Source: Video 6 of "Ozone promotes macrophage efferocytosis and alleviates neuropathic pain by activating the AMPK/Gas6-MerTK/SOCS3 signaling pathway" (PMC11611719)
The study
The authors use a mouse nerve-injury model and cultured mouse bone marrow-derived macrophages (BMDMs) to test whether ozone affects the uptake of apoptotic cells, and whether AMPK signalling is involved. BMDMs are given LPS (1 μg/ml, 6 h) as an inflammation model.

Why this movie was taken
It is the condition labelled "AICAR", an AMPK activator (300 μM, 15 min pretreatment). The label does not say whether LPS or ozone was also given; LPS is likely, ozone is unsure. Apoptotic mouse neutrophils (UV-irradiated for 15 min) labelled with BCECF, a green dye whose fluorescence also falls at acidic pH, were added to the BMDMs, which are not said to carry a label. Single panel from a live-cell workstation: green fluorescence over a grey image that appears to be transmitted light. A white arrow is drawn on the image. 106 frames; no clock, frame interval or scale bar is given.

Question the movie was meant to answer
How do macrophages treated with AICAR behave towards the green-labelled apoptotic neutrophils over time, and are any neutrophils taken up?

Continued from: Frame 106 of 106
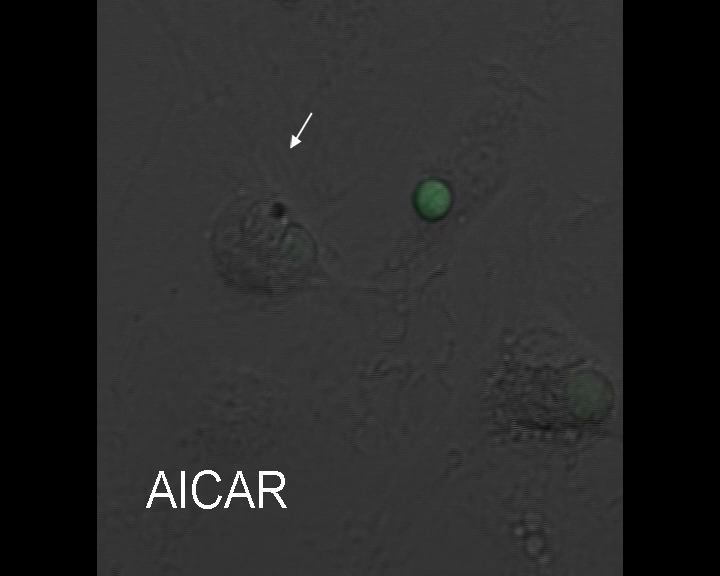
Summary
Macrophages clear apoptotic cells by binding them, pushing an actin-driven cup around them and acidifying the phagosome, as known from other work; acidity also dims BCECF. Here, AICAR-treated macrophages first only contact their prey. Through frame 12, neutrophils settle, and one rocks across the left-hand macrophage to its flank. From about frames 12 to 42, neutrophils at macrophage margins change shape but stay outside, while ruffles form and fade without capturing prey. Around frame 45 the flank neutrophil rounds, shifts inward and gains a dark outer rim; its BCECF nearly halves between frames 44 and 48, and by frame 65 granular host cytoplasm surrounds it. The same macrophage probably engulfs its upper neutrophil between about frames 89 and 93. Both corpses then lose their label abruptly: the upper between frames 98 and 102, the flank one in a single frame (104 to 105) with its outline kept. The edge macrophage carries a dim, probably internalized corpse from about frame 42. The second macrophage's neutrophil stays outside and fades slowly, by roughly 40% from about frame 24 to the end, so bleaching cannot explain the abrupt drops. Acidification is likely but unproven, because dye loss and focus also affect the signal.

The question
The movie answers this partly. AICAR-treated macrophages hold neutrophils at their margins for long periods, and the left-hand macrophage very probably takes up two. The flank neutrophil is the clearer case (outside at frame 31, rimmed, rounded and dimmer at 51, surrounded by cytoplasm at 65). The upper one is outside at frame 65 and appears enclosed at frame 93; its label is gone by 106. The edge macrophage's corpse looks internal at frames 65 and 106, but its entry was not seen. The second macrophage never engulfs its neutrophil.

A sister movie is labelled "LPS+AICAR", so this one was probably AICAR without LPS. A saline-treated macrophage in another sister movie also takes up a neutrophil, so uptake is not special to AICAR; in the LPS and the LPS, ozone and compound C movies the marked neutrophil still looks outside at the end. With one field per condition and no frame interval, this movie cannot show that AMPK activation increases or speeds uptake. In other work AICAR raised efferocytosis largely through p38, and blocking AMPK reduced the effect only partly (PMC4447456), so AICAR alone does not isolate AMPK.

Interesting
1. One macrophage probably engulfs two neutrophils in sequence, while another leaves its neighbour uneaten. Either macrophages differ in appetite, or corpses differ in "eat-me" signals such as phosphatidylserine. The difference is clear, its cause unknown. Annexin V imaging with a phospho-AMPK or AMPK activity reporter in each macrophage could separate these.

2. Neutrophils extend and withdraw points and spikes early (frames 3 to 36), and the flank one rounds up before uptake. Residual motility may delay engulfment until the cortex quietens. I am fairly sure of the shape changes, unsure of the link. Inhibiting ROCK or actin in the neutrophils alone, with a caspase reporter, would test it.

3. Corpse label falls in sudden steps rather than smoothly, and the two corpses vanish at different moments. The upper one's label widens as it fades; in the LPS+ozone sister movie a corpse's label also spreads and then disappears within a few frames. The corpse membrane may rupture inside the phagosome, exposing its dye to acid. The steps are clear; rupture is a guess, and the rise of one corpse as the other falls shows that height matters too. A corpse membrane marker, a pH-insensitive second dye, z-stacks and bafilomycin would resolve this.

